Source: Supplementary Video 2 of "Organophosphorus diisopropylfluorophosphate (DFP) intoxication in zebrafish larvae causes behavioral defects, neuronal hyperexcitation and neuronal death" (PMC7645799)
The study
The authors expose 5-day-old zebrafish larvae to DFP, an inhibitor of acetylcholinesterase, and examine movement, brain activity, cell death and synaptic proteins.

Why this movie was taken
It is the DFP example in the calcium imaging experiment; Supplementary Video 1 is the vehicle (1% DMSO) control. A living Tg[Huc:GCaMP5G] larva, whose neurons carry the calcium sensor GCaMP5G, was paralysed with pancuronium bromide, embedded in agarose and filmed after 3 h in 15 µM DFP. Single panel, one confocal plane about midway through the optic tectum, 20× objective, 512 × 512 pixels. The orange display is presumably a false-colour scale of GCaMP5G fluorescence (brighter when calcium rises); isolated blue or white pixels are probably saturated. Recorded at 2 images per second, played at 25 per second. Described as 3 min long, but the file's 276 frames would be about 2.3 min at that rate, so exact timing is unsure. No printed clock or scale bar.

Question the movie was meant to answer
What does neuronal calcium activity look like in the optic tectum after 3 h in DFP, and where and when, if at all, does it change?

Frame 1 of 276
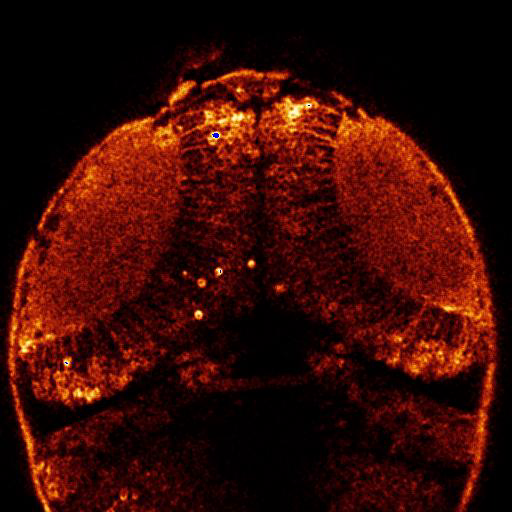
The optic tectum is the larva's main visual centre. Its two lobes flank the midline, with rostral probably toward the top and the hindbrain behind. In each lobe, the smooth lateral oval is neuropil, where retinal axons normally synapse onto tectal dendrites. The medial and caudal band is the periventricular layer, packed with neuronal cell bodies whose thin processes run in parallel into the neuropil. Excitation opens calcium entry routes in these neurons, inhibition limits its spread, and GCaMP5G brightens as calcium rises.

DFP blocks acetylcholinesterase, so acetylcholine should linger at nicotinic and muscarinic receptors and push circuits toward excess excitation. Pancuronium blocks muscle receptors, so the larva stays still while its brain remains active. The movie tests whether this drive yields scattered firing or synchronized, seizure-like discharge.

At this moment no tectum-wide discharge is evident: both neuropils glow moderately and evenly, and most periventricular somata are dim. The rostromedial and caudolateral cell clusters are brighter, and a few isolated round cells stand out, some ring-shaped as expected for a sensor largely excluded from the nucleus. These cells could be firing, calcium-overloaded and unhealthy, or simply rich in sensor. One frame cannot separate resting brightness from activity, so this is only the reference state.

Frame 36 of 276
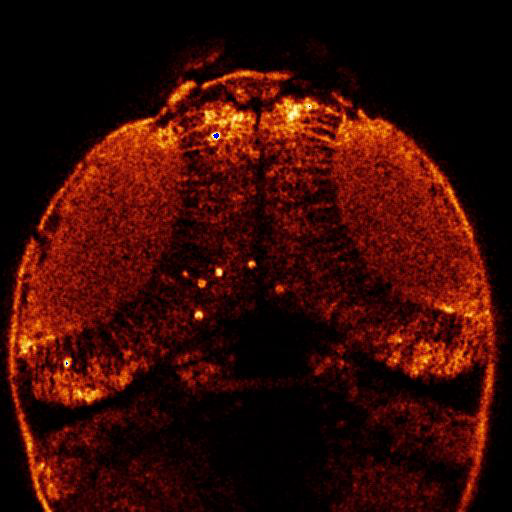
The tectal network stays mostly quiet for about 17 s at the nominal frame rate, with two small local rises but no discharge of a whole neuropil and no wave across the periventricular layer. Three hours of DFP have therefore not locked this tectum into continuous visible discharge. Inhibition and receptor desensitization may be containing the cholinergic drive, although sparse spikes could be lost at two images per second.

Between frames 11 and 12 the brain jerks caudally. The rostral neuropil of the lobe opposite the bright caudolateral cell brightens by about a quarter at 12–13, then fades while the brain stays displaced, so this is probably a calcium transient and not just a changed plane. A small superficial patch in the same lobe brightens at 32–33.

The isolated bright cells near the caudal midline and in the caudolateral layer stay bright throughout, so single bursts do not explain them. Sustained calcium elevation, perhaps in stressed or dying cells, or abundant sensor fits better.

A few ring-shaped hindbrain cells, visible at the start, fade by about frame 4, before any jerk. They had probably just ended a calcium transient.

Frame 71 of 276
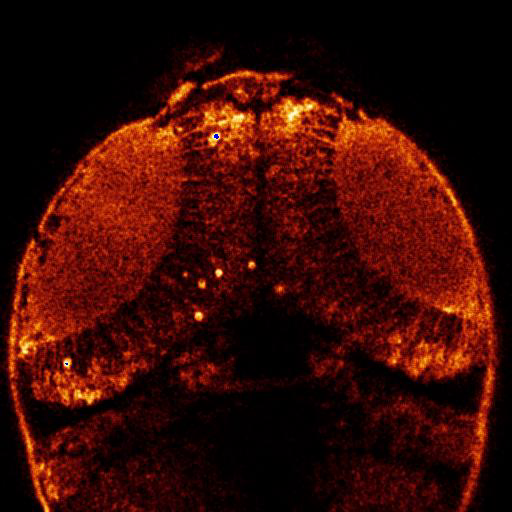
The tectum is quiet at first, then fires several small local bursts, some in each lobe. The rostral neuropil opposite the persistently bright caudolateral cell rises by roughly a fifth at frames 53–54, and both superficial neuropils glow very faintly for one frame at 58.

The brain jerks caudally between 66 and 67. The opposite neuropil brightens modestly at 67–68, and on the bright caudolateral cell's side the deep central neuropil rises by nearly half at 68. That activity then moves rostrally by 70 and is already weakening at 71. A few periventricular somata beside it brighten weakly at 68–69, so some local neurons probably fire. Tissue is sharp again by 67 and the two lobes follow different time courses, which favours calcium over a focus change. The movement, or the motor command behind it, could have triggered the activity.

Retinal axon terminals, tectal dendrites or both could supply the signal. The cholinergic nucleus isthmi reaches the tectum in larval zebrafish, and in other vertebrates its acetylcholine boosts release from retinal terminals (PMC6557330). DFP could strengthen this, but ordinary spontaneous input could look the same. The isolated bright cells remain steady.

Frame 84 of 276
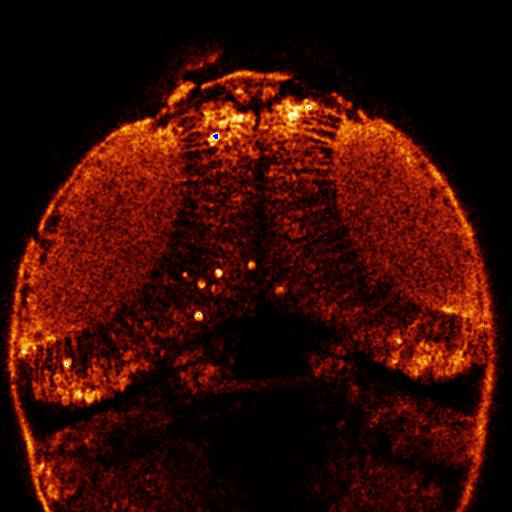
The local neuropil response proves brief: calcium returns to baseline by about frame 73, 1 s later at the nominal rate, so this tectum can still end a local excitation instead of letting it build. That decay suits a short bout of synaptic input, with calcium extrusion and probably inhibition restoring the baseline. The brain holds still and tissue detail changes little while the signal falls, so movement does not explain the decay.

After several quiet seconds, the central to caudal part of the same neuropil brightens at frame 82, by about a third in its deeper half, and is already weaker at 83. In zebrafish the temporal retina projects to rostral tectum and the nasal retina to caudal tectum (PMC7550190), so the two rises could reflect different input groups. Neither crosses the midline at this point, and somatic recruitment is at most weak. A faint ring-shaped cell near the caudal midline appears at the end, perhaps beginning to fire, while the persistently bright cells remain.

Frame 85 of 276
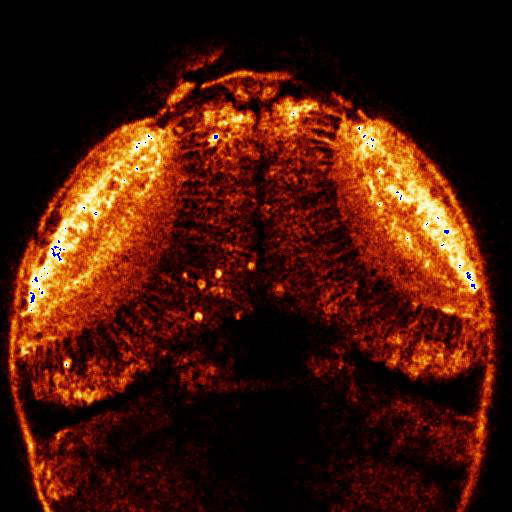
Both tectal lobes fire together: within one frame, about 0.5 s at the nominal rate, calcium surges in the two neuropils, with the superficial signal reaching nearly three times its resting level. Such near-simultaneous onset suggests a common input or spread between the lobes too fast to resolve here.

The response is layered. It peaks about four-fifths of the way from the deep edge to the surface, where a few points saturate; a weaker band rises deeper, and the deepest neuropil changes much less. Most retinal axons end in the superficial layers (PMC3685220), so the source is probably retinal terminals, the dendrites they contact, or both. Acetylcholine preserved by DFP could boost release there, but a shared sensory input could also trigger it.

Periventricular neurons join in. Many small somata and processes brighten in both lobes, most clearly toward the caudal midline, and the layer as a whole rises by about a quarter. Glow from the neuropil may add to that average but not to the discrete cells. The rostromedial and caudolateral clusters hold steady. It could be the onset of a seizure-like discharge; its spread and duration will decide.

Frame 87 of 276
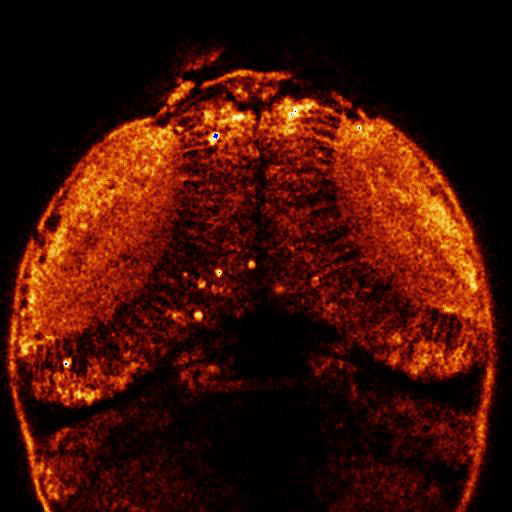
The synchronous volley begins to drain almost as soon as it began: calcium falls at once, but at frame 87, about 1 s after the peak at the nominal rate, roughly 40% of the superficial rise and more than half of the deeper rise remain. GCaMP5G itself takes about that long to dim, so the underlying input was probably a brief burst. Inhibition, transmitter depletion or simply the end of the input could have stopped it. The deeper neuropil declines more slowly, perhaps because tectal dendrites there stay active a little longer, although saturation at the peak makes the comparison approximate.

Periventricular recruitment is widest at 85–86 and narrows by 87, mostly on the side of the bright caudolateral cell. It appears together with the volley and does not travel as a wave. Near the caudal midline, one cell on each side is still brightening; one shows its soma and a process running toward the neuropil. Their steady rise over several frames suggests firing.

This fits a brief, interictal-like synchronous event or a shared visual response that did recruit tectal neurons; it has not become sustained discharge.

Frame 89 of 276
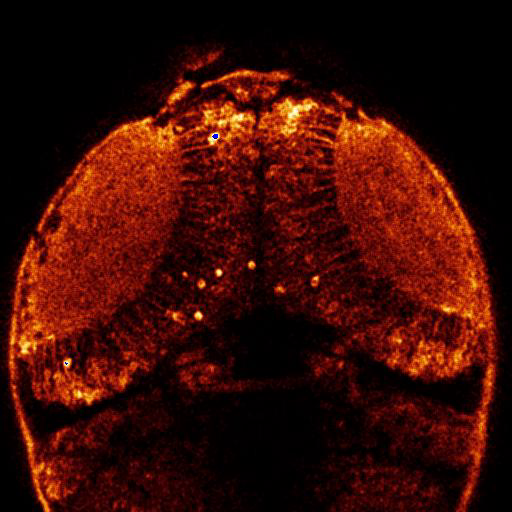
Both neuropils continue recovering, and calcium drains evenly on both sides. By frame 89, about 2 s after the peak at the nominal rate, only about an eighth of the superficial rise and a fifth of the deeper rise remain. No second volley interrupts the decline, which fits one burst of input followed by calcium extrusion and slow release of calcium from the sensor. Despite presumed acetylcholinesterase inhibition, the network does not immediately re-ignite.

A few periventricular neurons outlast the neuropil. Two cells near the caudal midline, one on each side, keep brightening to a peak around 88–89 while the neuropil falls. One now shows a bright, ring-shaped soma, though its process has faded. The brain stays in place and other tissue remains sharp, so continued firing or slow calcium clearance in these cells is more likely than a focus shift. Most other recruited somata are dimming, so this is sparse after-activity and not a delayed wave. The persistently bright cells outlast the volley, so their signal is largely independent of it.

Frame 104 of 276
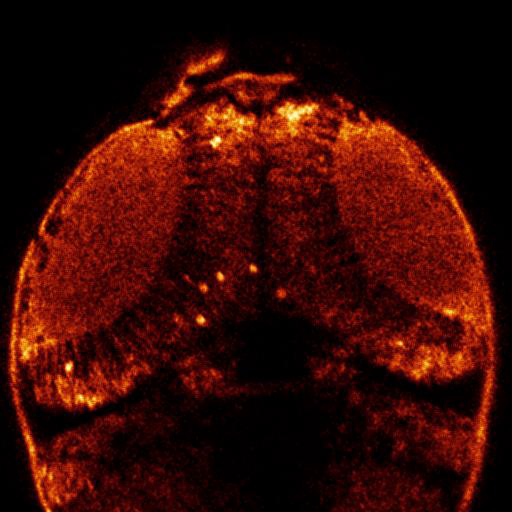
The tectum falls quiet after the volley. Calcium in the neuropil loses its last faint excess by about frame 94, and no second volley follows through frame 104, some 7 s after frame 89 at the nominal rate. DFP has therefore made neither lobe fire continuously, and whatever triggers a volley recurs only rarely, if at all.

The neurons that outlasted the volley recover at different rates. One ring-shaped periventricular cell near the caudal midline loses most of its signal by 94 and is back to its resting level by 98, while its counterpart on the other side stays raised for longer. The persistently bright cells around them hold steady. Such cell-by-cell decay suits calcium clearing after firing.

At 102 and again at 104 the brain jerks: the bright cells shift caudally together, fine processes blur and rostral surface tissue appears. The dimmer cells at 104 therefore do not show falling calcium, and neither neuropil rises with these jerks. The cause could be slippage or small twitches; pancuronium is a competitive blocker, so acetylcholine spared by DFP could partly overcome it at muscle.

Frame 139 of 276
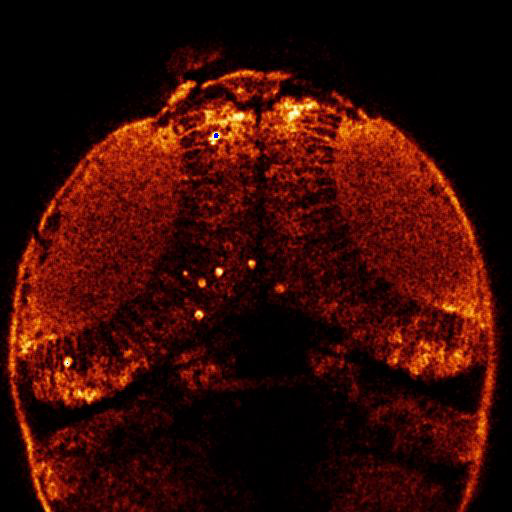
The tectum stays free of volleys for about 17 s at the nominal rate, with one local burst: neither whole neuropil surges and no wave crosses the periventricular layer. After 3 h of DFP, excitation therefore still appears contained, probably by inhibition, although receptor desensitization may also limit the cholinergic drive.

The brain keeps moving at first. It jerks caudally again at 107 and then in steps from 117 to 120, relaxing slowly rostrally after each; rostral surface tissue appears with the jerks and withdraws as the brain returns. Repeated abrupt steps favour small twitches over steady drift, though agarose slippage remains possible.

At 118, just after one step, the rostral neuropil opposite the persistently bright caudolateral cell brightens by about 30%. Tissue is sharp in that frame, and the rise fades over the next second while the brain is still displaced, so a calcium transient linked to the movement is likely. One small hindbrain structure also brightens over 118–122, strongest at 121, but it lies where the brain is shifting and may only have crossed the plane.

The isolated bright cells regain their intensity with sharpness, so their dimming at 104 was optical.

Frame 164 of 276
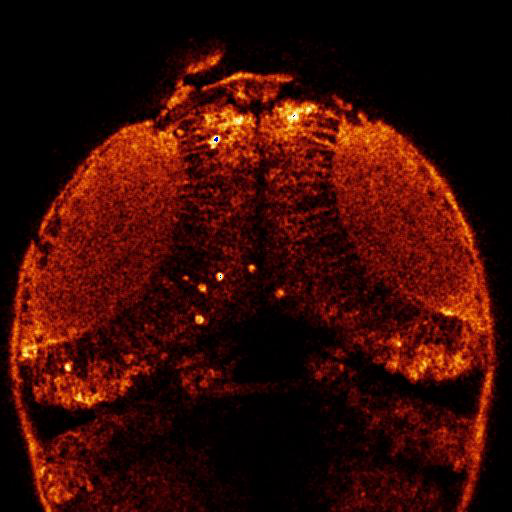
The tectum stays quiet through frame 160, about 10 s at the nominal rate: neither neuropil fires a volley and the periventricular layer shows no wave. Containment between bursts therefore continues.

Between 161 and 162 the brain jerks caudally again. All the persistently bright cells shift together, and rostral surface tissue reappears, much as in the earlier jerks. Abrupt movements that recur in the same direction at irregular intervals suit intermittent twitches better than steady drift. Acetylcholine partly overcoming pancuronium at muscle could cause them, but agarose slipping remains possible.

The rostral neuropil opposite the persistently bright caudolateral cell brightens by about a fifth at 162 and stays modestly raised at 164, while the other neuropil changes by only a few percent. The same patch has brightened after several earlier jerks, so a local calcium response to the movement or its motor command is plausible; the changed plane could contribute, and decay in later frames would help decide. The persistently bright cells vary only slightly, as expected from focus.

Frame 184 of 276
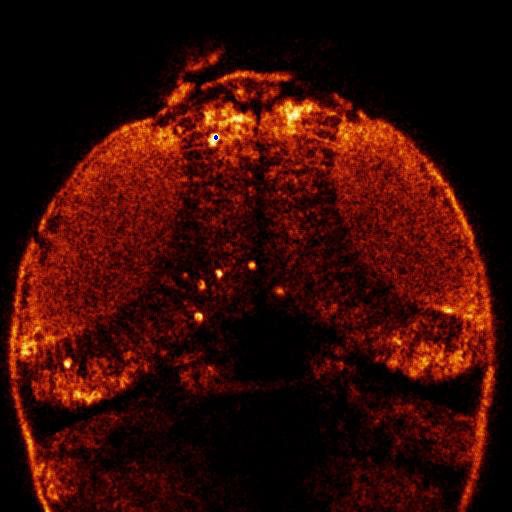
The tectum returns to its quiet state for another 10 s or so at the nominal rate, with no surge in either neuropil and no wave across the periventricular layer. The rostral neuropil opposite the bright caudolateral cell, raised after the jerk at 162, falls clearly at 166 and is back to baseline by about 169, while the brain is still displaced. A small calcium transient therefore explains it better than the changed plane. Excitation again ends by itself despite presumed acetylcholinesterase inhibition.

The brain creeps back rostrally from about 165 to 183, and the rostral surface tissue withdraws with it. This fast jerk and slow return suit a brief contraction followed by elastic recovery of tissue and agarose, although slippage is not excluded. At 184 fine neuronal processes begin to blur and the cells shift slightly caudally, so another movement may be starting.

The caudolateral bright cell varies only slightly and stays bright throughout, which fits small focus changes over a lasting calcium elevation or abundant sensor.

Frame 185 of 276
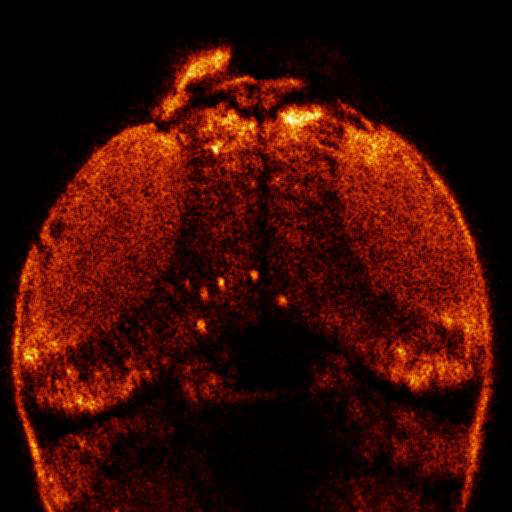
The larva's brain jerks caudally within one frame, about 0.5 s at the nominal rate, roughly twice as far as in the earlier jerks. The persistently bright cells, both caudolateral clusters and the rostral tissue shift together, so the brain is moving as a unit; the slight caudal shift at 184 was its start. Abrupt steps of different size that recur at irregular intervals suit brief muscle contractions. Acetylcholine spared by DFP may be partly overcoming pancuronium at muscle, but this is a guess, and agarose slippage is not excluded.

No volley accompanies the movement. The rostral neuropil opposite the bright caudolateral cell brightens by about a third, the other neuropil by about half as much, without the layered surge of frame 85, and periventricular somata do not clearly join in. Rostral tissue brightens, fine processes vanish and the caudolateral bright cell dims, so the changed plane must contribute. But the same rostral patch rose after jerks near 12, 67, 118 and 162, so a calcium response to the movement or its motor command is likely there as well.

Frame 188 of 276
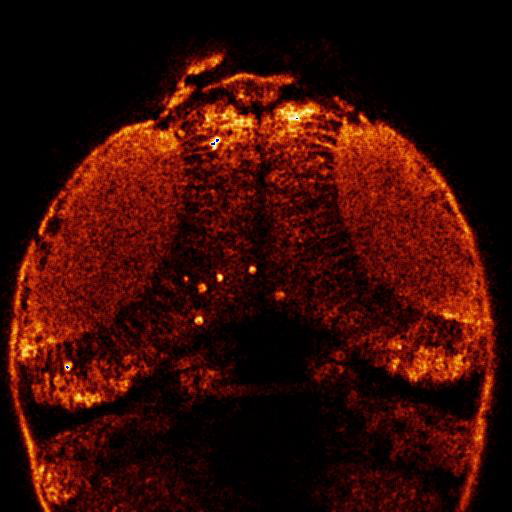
The brain recoils rostrally straight after the jerk, fastest in the first frame and then more slowly, and has recovered about half of the displacement by 188. This quick partial return fits a brief muscle twitch better than agarose slippage. As the plane recovers, parallel periventricular processes and round somata reappear, and the caudolateral bright cell regains its intensity; its dimming at 185 was therefore optical, and the lasting calcium elevation or abundant sensor remains.

One neuropil behaves differently. The rostral patch opposite the bright caudolateral cell is still bright, by about 40%, at 186, when tissue detail is already sharp, then weakens at 187 and is nearly gone by 188, about 1.5 s in all at the nominal rate. A small calcium transient therefore explains much of its brightening. Its decay suits a short burst in retinal terminals or tectal dendrites, perhaps driven by the moving visual scene or a motor command; both signals reach this layered neuropil in swimming larvae (PMC10667368). The other lobe shows only a weak rise that fades sooner, and few periventricular somata respond, so excitation again stays contained despite DFP.

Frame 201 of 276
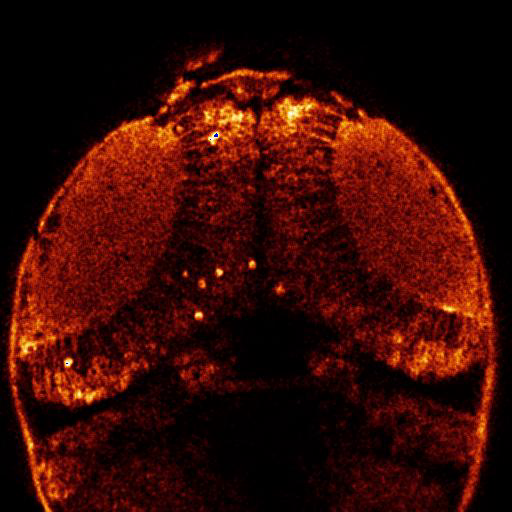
One neuropil, on the side of the persistently bright caudolateral cell, produces another local burst, and this one recruits cell bodies. Calcium jumps at frame 192, peaks at 193 with a rise of more than half in the deep central neuropil, and is mostly gone by 195, about 1.5 s after onset at the nominal rate. At 193 several periventricular somata beside it brighten too and fade with it, while the opposite lobe shows none. Tissue detail remains sharp, so a focus shift is an unlikely cause.

The pattern suggests a small group of tectal neurons firing together, with calcium entering their somata and dendrites. The bilateral volley at frame 85, strongest superficially, probably engaged a much wider input. No new jerk accompanies this burst, so such events do not require movement.

From 196 to 201 both lobes are quiet apart from changes close to noise, so local excitation again ends without building. The brain creeps rostrally, completing its recoil, and the persistently bright cells travel with it without losing their lasting signal.

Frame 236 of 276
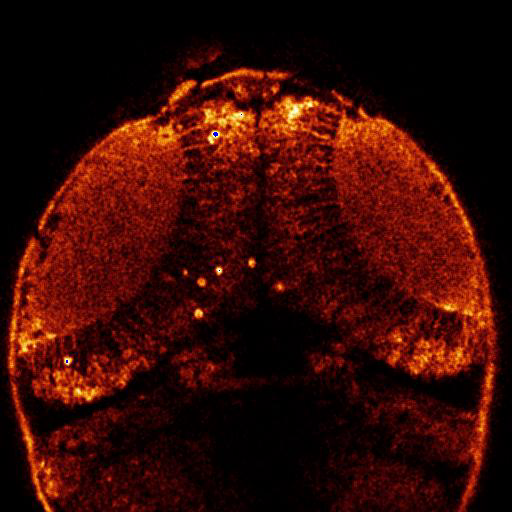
The lobe opposite the persistently bright caudolateral cell fires a strong local burst that includes many cell bodies. Calcium rises at frame 220 in the deep rostral to central neuropil, peaks at 222 with a gain of about three-quarters, and is nearly gone by 225, so the event lasts about 2.5 s at the nominal rate. About twenty soma-sized spots in the adjacent periventricular layer brighten in step, some with processes running into the active neuropil. The other lobe stays level. The tissue is sharp and the brain holds still, so neither a jerk nor a focus shift explains it.

The match between neighbouring somata and the neuropil they project into suggests a local assembly of tectal neurons firing together, with calcium in their cell bodies and dendrites. Similar assemblies fire spontaneously in normally reared larvae, even without eyes (PMC6161857), so DFP need not be the cause.

A weaker burst in the same lobe, at 205–206, involves the central neuropil and only a few somata. Neither event crosses the midline or develops into a tectum-wide discharge, so excitation stays contained. The persistently bright cells keep their signal.

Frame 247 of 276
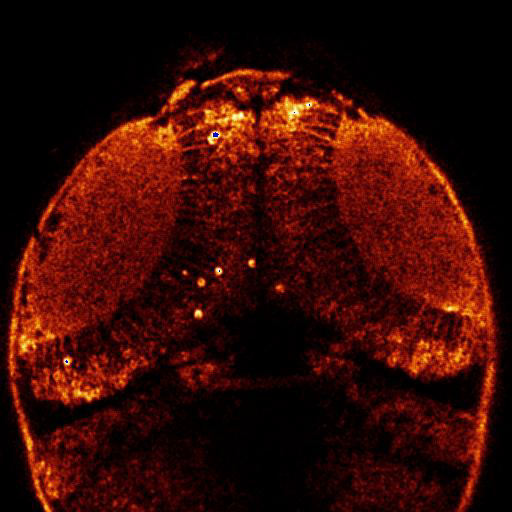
One neuropil, on the side of the persistently bright caudolateral cell, fires another short, local burst. Calcium is at rest at frame 238, raised across the rostral and central neuropil at 239–240, mostly gone by 241 and back to baseline by 243, so the event lasts about 2 s at the nominal rate. The bright cells stay sharp and in place, so neither a twitch nor a focus shift explains it.

The rise spans superficial to deep neuropil, about 30% rostrally near the surface and 20% deeper, without the sharp band of the volley at frame 85. This fits a regional group of input axons and tectal dendrites active together. Nearby somata do not visibly respond, unlike in the opposite lobe near 222, so the drive may stay below firing threshold or recruit cells outside this plane.

The opposite lobe stays level and no second burst follows through 247, so the excitation again ends by itself. Local bursts do recur, but untreated tectum is also spontaneously active, so they cannot by themselves be attributed to DFP.

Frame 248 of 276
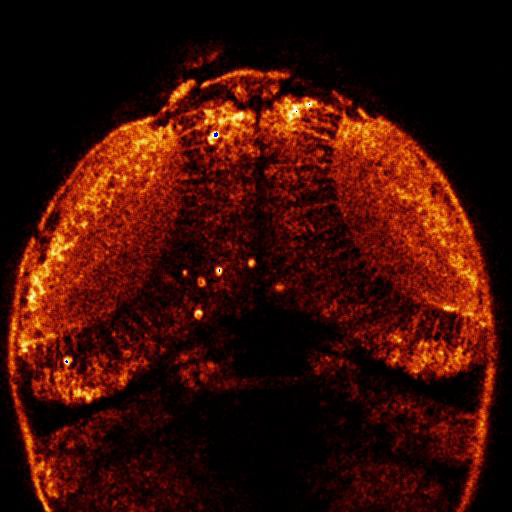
Both tectal lobes fire together again: within one frame, about 0.5 s at the nominal rate, calcium jumps by about 60% in a superficial band of each neuropil. Roughly 80 s after frame 85, this shows that the synchronous volley can recur, here at about a third of the earlier size. The same depth responds most, while deep neuropil rises less than 20%. Periventricular somata do not visibly join in, unlike at frame 85, which suggests that only the larger volley drove many tectal neurons to fire. The bright cells stay in place, so no twitch or focus shift explains it.

The band runs along most of the rostrocaudal axis, along which zebrafish tectum maps the retina, so the input is broad rather than one visual spot. Each lobe receives axons from the opposite eye; simultaneous onset therefore suggests both eyes were driven, or a shared central input. Retinal terminals and their target dendrites are the likely source, with acetylcholine spared by DFP possibly boosting release, but a light change could do the same.

The one-sided burst near frame 240 had ended several seconds earlier, so it is not an obvious trigger. Later frames must show whether this volley also stops quickly.

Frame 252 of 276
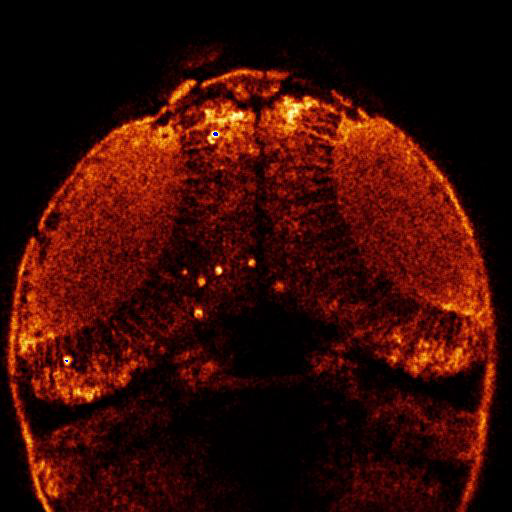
The second volley drains quickly, and one neuropil follows it with a local burst. Calcium in both superficial bands is still about 70% of its peak at frame 249. In the lobe opposite the persistently bright caudolateral cell it falls to about a quarter by 250, 1 s after the peak at the nominal rate, and is close to baseline by 252, so the shared input was again probably one brief burst.

At 250, the neuropil on the side of the bright caudolateral cell brightens in its rostral part, reaching deeper than the volley's band. This patch stays raised at 251 and is fading by 252. The bright cells hold their position and sharpness, so this is a calcium response rather than movement. Retinal input may have passed its excitation to tectal dendrites there, but the same rostral neuropil also fired near 240 without a volley, so coincidence is possible.

Nearby somata scarcely respond and no wave follows. Even two events in succession do not build into sustained discharge, so excitation remains contained despite DFP.

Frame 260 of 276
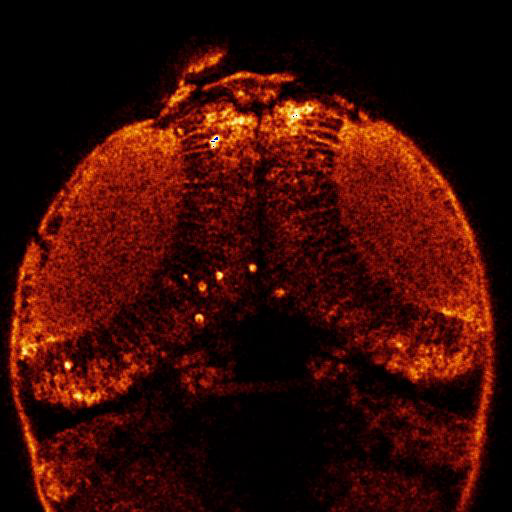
The tectum returns to rest after the second volley and its local sequel: from 253 through 259, about 3 s at the nominal rate, both neuropils stay level and the periventricular layer shows no wave. Excitation again fails to re-ignite despite DFP.

At 260 the brain jerks caudally within 0.5 s, after a still period of more than 20 s. The persistently bright cells and both caudolateral clusters shift together while rostral tissue reappears. Jerks have now come singly and in clusters, at irregular gaps of roughly 7 to 40 s. That still suits intermittent muscle twitches, perhaps from acetylcholine partly overcoming pancuronium, although agarose slippage remains possible. The jerk comes about 6 s after the volley at 248, too late to be its direct motor output, and the volley itself came without movement.

The rostral neuropil opposite the bright caudolateral cell is only slightly brighter at 260, which the changed plane could explain; the next frames must show whether it rises as it did after earlier jerks.

